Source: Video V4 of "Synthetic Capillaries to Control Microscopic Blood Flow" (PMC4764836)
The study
The authors use optical tweezers to place living human cells one by one in a microfluidic channel, fixing each in a small block of light-cured hydrogel, to build capillary-like tubes. The lumen is lined by human microvascular endothelial cells in a PEG-based gel, flanked by placental pericytes; fibroblasts in a gelatin-based gel can surround the tube. They test the mechanics, blood flow and oxygen transport of these constructs.

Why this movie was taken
The text cites it both with the red blood cell perfusion experiments and where whole human blood is put through a capillary; the latter is the more specific citation, so whole blood is likely but not certain. The view is a single panel, apparently label-free grey-scale transmitted light focused on the lumen; no fluorescent marker is evident. Flow experiments in the paper used a pressure difference across the channel and frames 8-32 ms apart, but the pressure, additives, frame interval and scale of this movie are not stated. There is no printed clock or scale bar.

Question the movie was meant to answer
How does human blood behave in the lumen of a capillary built from human cells, and how do the lumen and surrounding cells behave meanwhile?

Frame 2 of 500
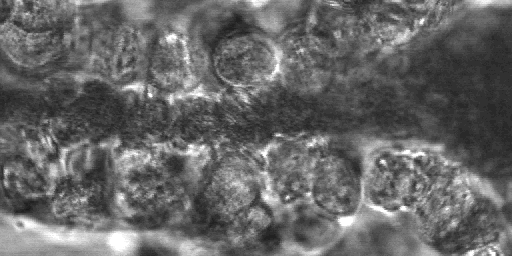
This is a capillary-like tube assembled cell by cell. Endothelial cells, each held in a block of PEG-based hydrogel, line a narrow lumen, and pericytes should lie just outside them, although nothing here labels either type. Most wall cells look rounded and granular, as expected of freshly placed, gel-held cells; in a native capillary, endothelial cells flatten into a thin sheet. The gel therefore probably supplies much of the wall's shape and sealing.

A pressure difference drives fluid through the lumen. Red cells, at roughly 8 µm across, normally fold and line up to pass through vessels about their own width, while stiffer, stickier white cells and platelets can slow or block them. The experiment asks whether blood, probably whole blood, passes through this tube and whether the wall withstands it.

The lumen is open and already filled: a dark, finely mottled band runs between the two rows of cells and continues into an equally dark, wider space at its mouth. That fits a dense suspension of red cells, whose haemoglobin absorbs and whose bodies scatter light, but no single blood cell can be outlined. Faint streaks in the lumen hint at motion within the exposure; one frame cannot establish flow or its direction. The wall cells have distinct borders and show no obvious breach.

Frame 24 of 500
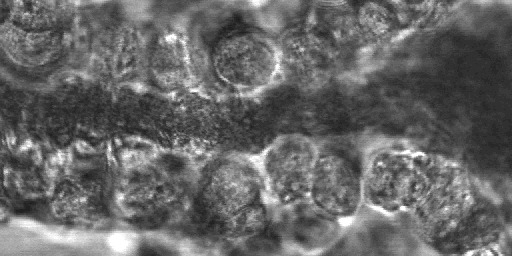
Blood is moving in the lumen while the endothelial wall holds. The dense suspension's mottling is mostly replaced from one frame to the next, surviving only briefly near frames 2-3 and 17-18, so most red cells cross faster than the frames can follow. The round upper-wall cell and the paired lower-wall cells keep their place and shape. There is no sign of a plug.

The motion probably pulses. At the mouth, the upper wall shows a bright body in frames 3, 10, 13 and 15 but a clean edge in many frames between, and a small body behind the round lower-wall cell also flips between two appearances. A pressure that rises and falls between frames would do this.

In the recesses of the bumpy lower wall, away from the mouth, an oval body gives way to ring-like ones, as expected if single blood cells enter and leave. Beyond the lower wall, striped bodies shift away from the mouth over frames 16-22, probably edge-on red cells outside the lining; one focal plane cannot show whether they leaked through gaps or passed above or below the tube.

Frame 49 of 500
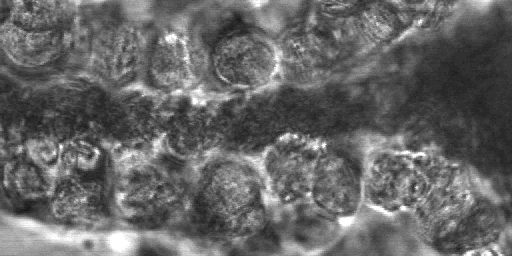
Blood keeps moving through the core of the lumen, but some cells are now pausing at its edges. The mottling still renews almost every frame, while the wall cells stay put. Where the wall is bumpy, flow should slow in the recesses, so a red cell pushed there can linger. By now, two curled, ring-like bodies sit in neighbouring lower-wall clefts. They are about half a wall cell across, which suits deformed red cells.

Other bodies are captive rather than passing. At the mouth, the bright upper-wall body returns to the same spot in frames 34, 37-38, 40-41 and 45, with a clean edge in between, and the small body behind the round lower-wall cell is present throughout, shifting and changing outline from frame to frame. A held red cell or flexible gel flap pushed to and fro by a pulsing pressure would explain both.

A smooth pale bulge grew from the upper wall into the lumen, then shrank. It could be a pocket of cell-poor plasma, or a pale cell or gel flap displaced by flow. None of this blocks the tube.

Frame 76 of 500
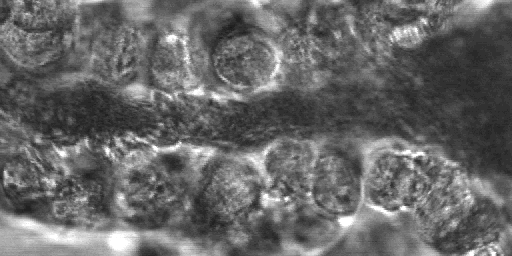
Blood slows almost to a halt near the middle of this interval and rocks to and fro on either side of it. Around frames 57-65 the lumen's mottling survives between frames and shifts toward the mouth, then back, along its whole length. Outside the lower wall a small dark particle, about platelet-sized, does the same: it drifts away from the mouth until about frame 58, then back, jumping by up to about a wall cell between frames. Lumen and outside fluid are therefore probably driven together by a changing pressure.

The curled bodies in the lower-wall clefts, a cap on the paired cells and a cup-shaped body mid-lumen hold similar shapes through the lull, as soft red cells snagged on gel would. The cap and cup go as the motion quickens, and the curled bodies loosen.

The body behind the round lower-wall cell is not released. From frame 70 it shows on odd frames, while on even frames a granular body lies in the cleft beside that cell: probably one red cell being pushed back and forth. The bright upper-wall body at the mouth also stays captive. The wall cells hold.

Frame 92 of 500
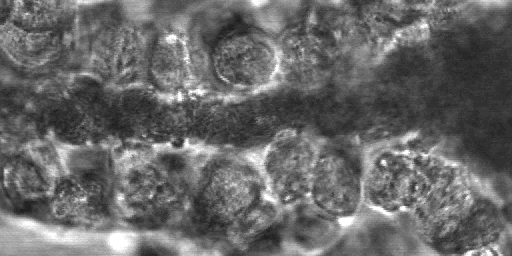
The lumen stays open, and the bodies held in its lower wall keep moving to and fro while one pocket empties. Midway through the interval, fine streaks run along the tube axis, as expected of cells blurred by fast flow. By now the lumen away from the mouth looks coarser and its upper border bulges in rounded lobes, probably suspension filling recesses in the wall.

The farthest lower-wall pocket flickers with folded bodies until about frame 83, then shows smooth gel, so that catch was reversible. Beside the round lower-wall cell, a body behind it and granules in the cleft take turns, often on alternate frames, which fits one red cell pushed back and forth through a tight gap. A ring first crosses the near paired cell at frame 91.

A small dark body, about a fifth of a wall cell across, now sits on the lower luminal border. It is small enough for a platelet or fragment, but a red cell seen edge-on or gel debris could look similar.

At the mouth the bright upper-wall body keeps giving way to a folded edge and returning, so something captive flexes there. The round endothelial cell and its neighbours do not move.

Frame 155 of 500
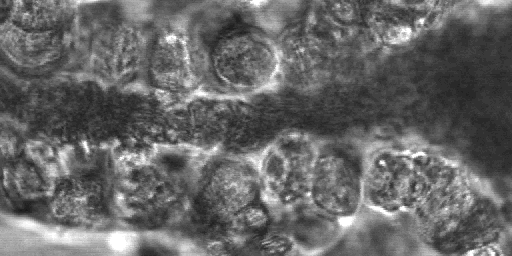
Blood nearly stops in the lumen within this interval, then moves off again. Around frames 127-142 the mottling, replaced almost every frame before, keeps its pattern and shifts only slightly, first to and fro and then mainly away from the mouth, along the whole channel. The driving pressure probably came into balance and reversed; no plug forms, and motion resumes without any obstruction being seen to clear.

The pause lets a leak be followed. Rings and curled bodies had crossed the outline of the paired cell nearer the round lower-wall cell since frame 91, too scattered to link. From frame 133 a granular body slides across that outline and reaches its deep edge by frame 144. Similar bodies then lie in the cleft beside the round cell, and striped ones emerge behind it by frames 151-155. Organelles would not travel like this, so red cells probably pass above or below the paired cell and leave through the cleft, though several bodies are involved and some step backward.

By now a ring rocks over the same cell. The farthest pocket stayed empty for most of the interval, and the round endothelial cell holds its place.

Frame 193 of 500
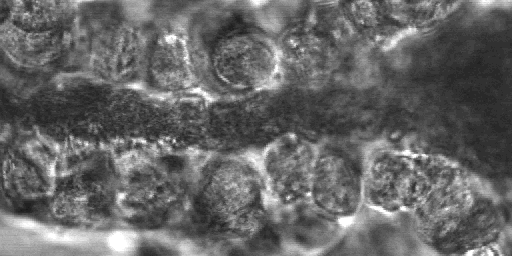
Some red cells are now clearly outside the lining while blood still moves in the lumen. Bodies pass from behind the round lower-wall cell into the clear space beyond the lower wall: a folded cluster by frame 161, then two dark-rimmed rings together around frames 172-176, then one ring and a narrow striped profile. At about half a wall cell across, they fit biconcave red cells turning over.

Their path can be followed over short runs. The cells jump forward and back between frames, yet overall they travel away from the mouth; the striped profile, for example, moves steadily that way over frames 180-184. The space is empty again by about frame 190, so the escape is intermittent. A pulsing pressure with a net outward push would give this pattern, though where the cells crossed the wall is still partly hidden.

The ring over the near paired cell rocks in place until frame 162, after which that cell stays plainly granular, supporting blood cells passing over or under it. Streaks briefly cover a fixed dark recess in the lower wall, probably blood sweeping across it. The wall cells hold and no plug forms.

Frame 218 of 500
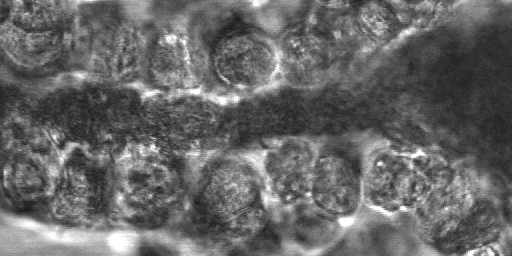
Blood still fills and moves through the lumen, and the busiest exchange is now in the lower-wall pocket farthest from the mouth. There a smooth patch becomes a shallow cup that lasts for several frames, then an arch, while granular material deeper in the pocket is replaced by a narrow, striped profile. A red cell folding and turning as it is pushed into the cleft would explain this; several cells replacing one another, or a flexing gel flap, could look similar.

Other sites turn over faster. Stripes, then ring-like bodies, cross the paired lower-wall cells over frames 203-211 and are then gone, so cells pass there without adhering. Behind the round lower-wall cell, the captive body stays and keeps flipping between a distinct ring and a faint granular disc. At the upper wall by the mouth, a clean edge with a round cell behind it now predominates, the bright body returning for single frames only; repeated return to one spot suggests a captive body or flap moved by the pulsing pressure.

The space beyond the lower wall stays empty, so visible escape there has paused. The round endothelial cell holds firm.

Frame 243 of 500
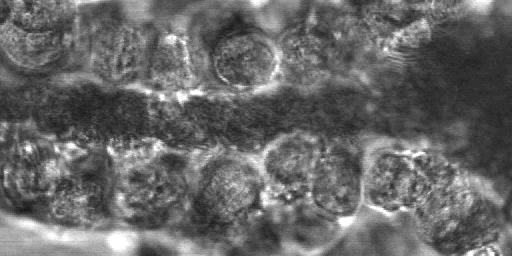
Blood slows in the first part of this interval and rocks along the lumen before speeding up again. Over frames 218-230 the mottling survives between neighbouring frames and shifts alternately toward and away from the mouth, ending with a run toward the mouth. A step between coarse mid-lumen suspension and darker, finer suspension nearer the mouth persists through this, then fades as the motion quickens.

The farthest lower-wall pocket follows the rocking. Until about frame 236 it switches between two repeating pictures, an arch low in the pocket and ring-like outlines at its lip; then folds and cups replace them, with only a dark smear in the current frame. Repetition suits the same red cells being pushed in and out, and makes a fixed gel flap less likely there.

The round lower-wall cell's captive body is likewise displaced, not lost: from frame 235 it appears behind that cell in some frames and gives way to granules in the neighbouring cleft in others. Bodies also cross the near paired cell around frames 239-241, supporting passage above or below it.

The upper wall at the mouth still alternates between a clean edge and a bright body. The wall cells hold, and the lumen stays open.

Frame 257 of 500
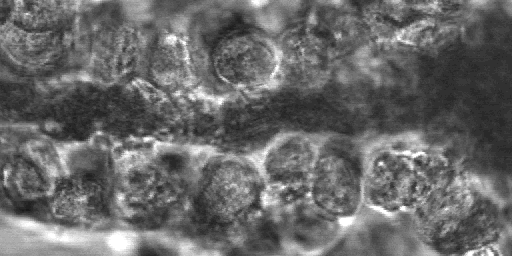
A probable side route is now plain at the cleft between the round lower-wall cell and the neighbouring pair, and blood in it is moving both ways. Until frame 250 a body behind the round cell and granules at the cleft's deep end mostly take turns on alternate frames; at frame 244 a narrow profile lies along the cleft. One or two red cells being pushed back and forth through a tight gel gap by a pulsing pressure would explain this better than a stream of new cells. From frame 251 the body stays in the cleft in nearly every frame, turning from granules to folds and back, so the balance has shifted toward the lumen side.

A cluster also crosses the near paired cell at frame 248, so passage over or under that cell remains likely.

The farthest lower-wall pocket empties. An arch, a curled outline and a tilted fold appear in turn, then only smooth gel from about frame 251, so that trapping was reversible.

Mid-lumen has turned coarse again, with a step to finer, darker suspension toward the mouth. No plug forms, and the wall cells keep their places.

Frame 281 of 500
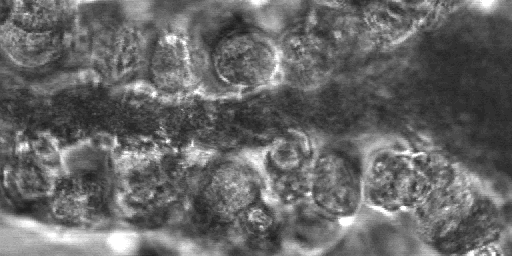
Blood keeps moving in the lumen, while the cell caught beside the round lower-wall cell shuttles in and out of its pocket. At first a folded body lies in the cleft; it then appears behind the round cell, returns to the cleft around frames 264, 267-268, 270 and 276, and from frame 277 stays behind as a compact bright knot. When one site is occupied the other is usually bare, and in-between frames show the body at the junction, bent or ring-like. A single red cell squeezed to and fro through a tight gap would look like this, though a succession of cells cannot be excluded.

Over the luminal side of the near paired cell, a ring or two come and go from frame 262, shifting between its two edges while the cell's outline holds. That suits red cells rocking above or below it.

At the upper wall by the mouth, the bright body is present in most frames, with the clean edge returning only occasionally, as expected of something captive being flexed. Granular, streaked material covers the fixed dark recess again, probably blood crossing the wall's face. The farthest pocket stays empty until curled outlines reach its lip near the end. The wall cells hold.

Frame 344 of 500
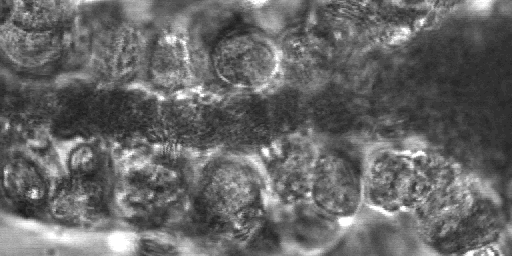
Blood comes almost to rest in the lumen during this interval, and red cells can be followed out along the side route. Around frames 293-306 the suspension keeps its pattern and shifts only slightly to and fro, from the far end to the mouth, then starts away from the mouth. No plug is seen before or after, so the driving pressure probably balanced and reversed.

During the lull a folded body sits in the cleft beside the round lower-wall cell, and a ring lies over the near paired cell. As motion resumes, the cleft body moves behind the round cell by frames 309-312, with one return. The ring slides to the paired cell's edge, turns into a narrow striped profile by about frame 312 and lies deep in the cleft by frames 328-333. Two cells thus advance in turn, outward from the lumen, with back-steps: red cells probably cross above or below the paired cell, then squeeze edge-on through the gel gap.

Beyond the round cell, streaked bodies appear by the end. The farthest pocket, empty through the lull, now holds a ring. The bright body at the upper mouth barely changed while flow paused. The wall cells hold.

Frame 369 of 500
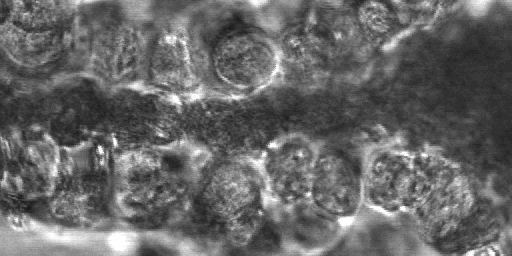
Red cells have escaped past the lining again, while blood still fills and moves through the lumen. Beyond the lower wall a ring-like body emerges at about frame 348, and ring-like and folded bodies then step away from the mouth over frames 350-358, followed by a layered, edge-on profile. They jump back between some frames, but the net travel is outward and away from the mouth, and short runs can be linked. The space clears after about frame 364, with granular material reaching its far end.

Another cell takes the side route: an elongated body crosses the near paired cell at frames 347-348, narrows at its edge, and lies as a striped profile along the cleft in frames 350-351.

The farthest lower-wall pocket soon lost its ring. Bright bodies then gathered at its luminal lip, a tilted oval lay inside, and a narrow striped profile has since stayed against the side, probably red cells turning edge-on in gel. A ring briefly crossed the neighbouring granular wall cell, so out-of-plane passage is not confined to the pair.

At the mouth, the upper wall mostly shows a clean edge with a round cell behind it. Rounded dark lobes bulge the lumen's upper border, probably suspension filling recesses, without a plug.

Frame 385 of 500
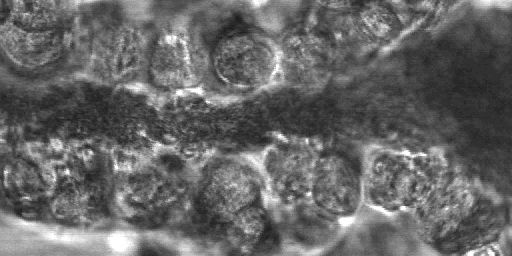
Red cells are piling into the rough lower wall far from the mouth, while the core of the lumen keeps moving. In the farthest pocket, the narrow striped profile is replaced by a bent fold that persists for several frames, then by layered bodies, and now by smaller granular outlines. Over the neighbouring granular cell, a ring-like body gathers at the luminal border. It is followed by a tilted striped oval and two bright bodies beside the fixed dark recess, most of which are gone now. Slow flow between bumps would let cells collect and tumble there until the stream takes them back.

Behind the round lower-wall cell, a body stays throughout and changes with the pulse: it is a faint granular disc in most frames and a dark-rimmed body with a bright centre in frames 373, 378 and 380. One held red cell tilting or shifting would do this. Nothing now lies in the neighbouring cleft. Beyond the wall the space has cleared.

The dark upper lobes kept their shape for several frames before flattening. At nearly a wall cell across, they are probably suspension filling recesses. The wall cells hold.

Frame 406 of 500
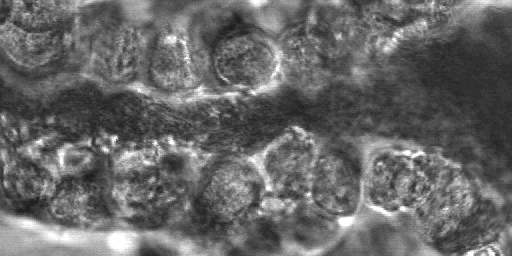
Red cells stayed lodged in the lower wall, rocking in place while blood kept moving in the lumen. In the middle of the interval, around frames 388-401, neighbouring frames fall into repeating pictures. In the farthest pocket, a tall striped oval and a layered cluster take turns; over the near paired cell, a striped oval recurs for more than a dozen frames; behind the round lower-wall cell, a long bright-centred body alternates with a granular disc. In the lumen, mottling shifts alternately toward and away from the mouth. A pulsing pressure moving the same trapped cells explains this without any release.

Toward the end the swings widen. The long body behind the round cell becomes a taper that comes and goes, and from frame 402 some frames instead show a body crossing into the neighbouring cleft, as in the current one, where a bright lobed body sits there. The cell has probably been pushed back through the gap, not freed.

Along the upper wall, a coarse cup mid-lumen appears in some frames and is smoothed into streaks in others. Wall cells hold, and no plug forms.

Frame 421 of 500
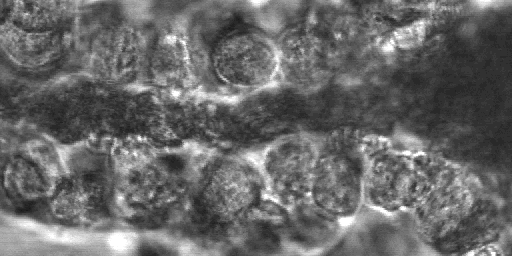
A red cell beside the round lower-wall cell is being pushed to and fro through the cleft, not delivered once. Through frame 420 the sites alternate almost perfectly: even frames show a folded or granular body at the cleft's deep end and nothing behind the round cell, odd frames the reverse, with the body there tapered, striped or granular. One soft cell squeezed back and forth by a pulse near half the frame rate would explain this, though two cells moving together cannot be excluded. In the last two frames the body stays in the cleft.

Other cells move over the neighbours. Around frames 414-419, bright and ring-like bodies appear within the outlines of both paired cells, so out-of-plane passage continues.

The farthest lower-wall pocket, meanwhile, empties: its ring becomes folds, an arch, then narrow stripes, leaving smooth gel between sharply outlined wall cells. The pile-up there was therefore reversible, without firm adhesion.

Trapping has partly shifted toward the mouth, where striped bodies now line the luminal edge over the farther paired cell and its neighbour. Mid-lumen turned coarse and streaky, but the wall cells hold and no plug forms.

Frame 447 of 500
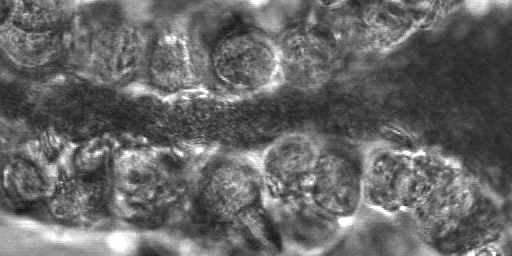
Red cells keep shuttling in the side route by the round lower-wall cell. A folded body holds in the cleft until about frame 427, then cleft and pocket take turns frame by frame until 433. After that the body is mostly behind the round cell, as a comma, a striped disc or a long taper, with brief returns to the cleft at frames 439 and 443. The same shapes recur at the same places, as expected of a soft cell bent by a tight gel gap. The motion is reciprocal, so the taper's outward point does not show which way the cell is going.

A further cell approaches: around frames 441-447 a dark-rimmed body over the near paired cell moves between its centre and the edge facing the cleft, so out-of-plane passage continues.

The farthest pocket shows a triangular ring that comes and goes on nearby frames, then is empty, then alternates between an arch and curled bodies.

At the upper mouth, the bright body alternates with a clean edge, strictly so over frames 428-435. Return to one place and shape suggests a captive body or flexible flap. The lumen stays open and the wall cells hold.

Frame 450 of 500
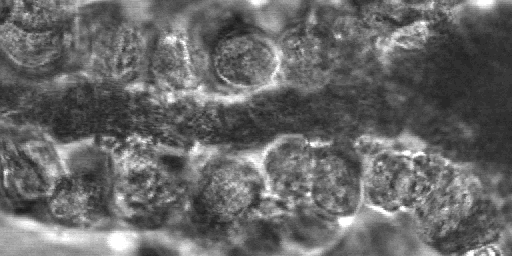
The red cell behind the round lower-wall cell has moved back into the neighbouring cleft, while blood keeps moving in the lumen. Over three frames the long taper broadens into a granular body, narrows to a taper again, and is gone just as a folded granular body fills the cleft's deep end. One soft cell pushed back toward the lumen explains this better than release, though I cannot prove it is the same cell.

The farthest pocket changes in step: its curled body gives way to a granular arch, bright outlines return at the lip, and only smooth gel with a sharp luminal edge remains. Two separate sites shifting together fits a swing in the driving pressure.

A dark-rimmed body crosses the near paired cell and sits at its cleft-facing edge, then is no longer visible there, so out-of-plane passage continues. Blood has shifted onto the neighbouring granular cell's luminal face and streaks over the farthest one. At the upper mouth, the clean edge has again given way to bright material, as the captive body or flap there flexes. The wall cells hold.

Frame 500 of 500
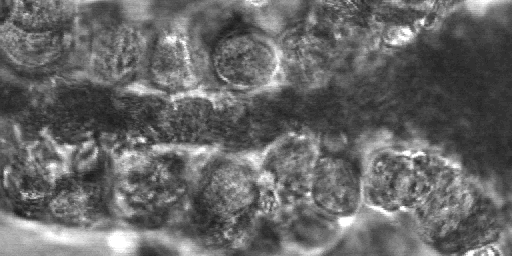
Blood nearly halts in the lumen once more, then moves again as the movie ends. Around frames 464-474 the suspension keeps its pattern, edging toward the mouth, pausing, then setting off away from it along the whole channel. Through the pause a folded body rests in the cleft beside the round lower-wall cell. As motion resumes it bends, passes behind that cell by about frame 475 and, apart from a return at frame 480, stays there as a taper, stripes or a knot.

Other cells then follow. Bright caps on the paired cells from frame 478 give way to bodies that slide over the near one to its edge; a narrow oval stands in the cleft at frames 487-491, and a folded, striped body fills it now. With back-steps, red cells again move outward over or under the paired cell and into the gap.

The farthest pocket holds a curled body through the pause, empties, then refills, so trapping stays mostly reversible. The scalloped upper border mid-lumen held through the pause, smoothed, then bulged again.

The wall cells never shift visibly and no plug forms, but the lining leaks around individual cells. The pulse is too fast for these frames, so net flow through the core remains unmeasured.

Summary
Gel-held cells, presumably endothelial, form a bumpy wall around an open lumen filled with dense suspension. The wall cells keep their places within about a hundredth of their width, and the lumen does not widen.

The blood does not stream steadily. Its mottling is mostly replaced from frame to frame, but near frames 127-142, 293-306 and 464-474 it almost stops, at roughly equal intervals of about 167 frames, and partial lulls come near 57-65 and 218-230. In these lulls it shifts alternately toward and away from the mouth along the whole channel. Between them, trapped bodies often alternate between two positions on successive frames.

Bodies that fit deformed red cells lodge in the recesses and mostly leave later; the farthest lower-wall pocket empties by frames 84, 251, 420 and 476. Other cells pass the lining: they cross the near paired cell's outline, enter the cleft beside the round lower-wall cell, and appear behind it (frames 133-155, 286-333, 478-500). Red cells travel away from the mouth outside the wall near frames 16-22, 155-188 and 348-364. No plug forms.

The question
The movie answers this partly. Dense blood enters and moves in the lumen without blocking it or visibly displacing or deforming the wall cells. Motion is reciprocating, at least in part, with near standstills that end without any obstruction being seen to clear, so the driving pressure probably varies. Trapping at the rough wall is mostly reversible. The lining is not sealed, but one focal plane cannot show whether cells pass above or below the paired cell or through a gel pocket.

Direction can be read only in the lulls; net flow and speed cannot, because the frames are too far apart and their interval is not stated. White cells and platelets are not identified, so the movie cannot confirm whole blood.

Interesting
1. The flow rocks. Lumen texture and a small particle outside the wall (frames 49-73) both reverse direction, and the lulls recur regularly. I am sure of the reversals, less of their cause: a pulsing pressure is likely, and the slow cycle may partly reflect a faster pulse sampled too coarsely. Faster imaging with a synchronised pressure record would settle it.

2. The side route works both ways but leaks outward. Cleft and pocket are occupied in turn (frames 70-84, 405-420, 428-433), suggesting one cell pushed to and fro, while runs after the near standstills advance outward. I am fairly sure of the shuttling, moderately of the net direction. Sparse labelled red cells, confocal sections and fluorescent dextran would trace it.

3. A bright body at the upper mouth returns to the same spot throughout, in over half the frames, alternating with a clean edge. It is probably a captive red cell or flexible gel flap. Most other caught bodies leave, so geometry rather than firm adhesion may hold them. Comparing fresh tubes with flattened, cultured linings, resting or TNF-activated, and staining ICAM-1 and blood-cell types would separate shape from adhesion.

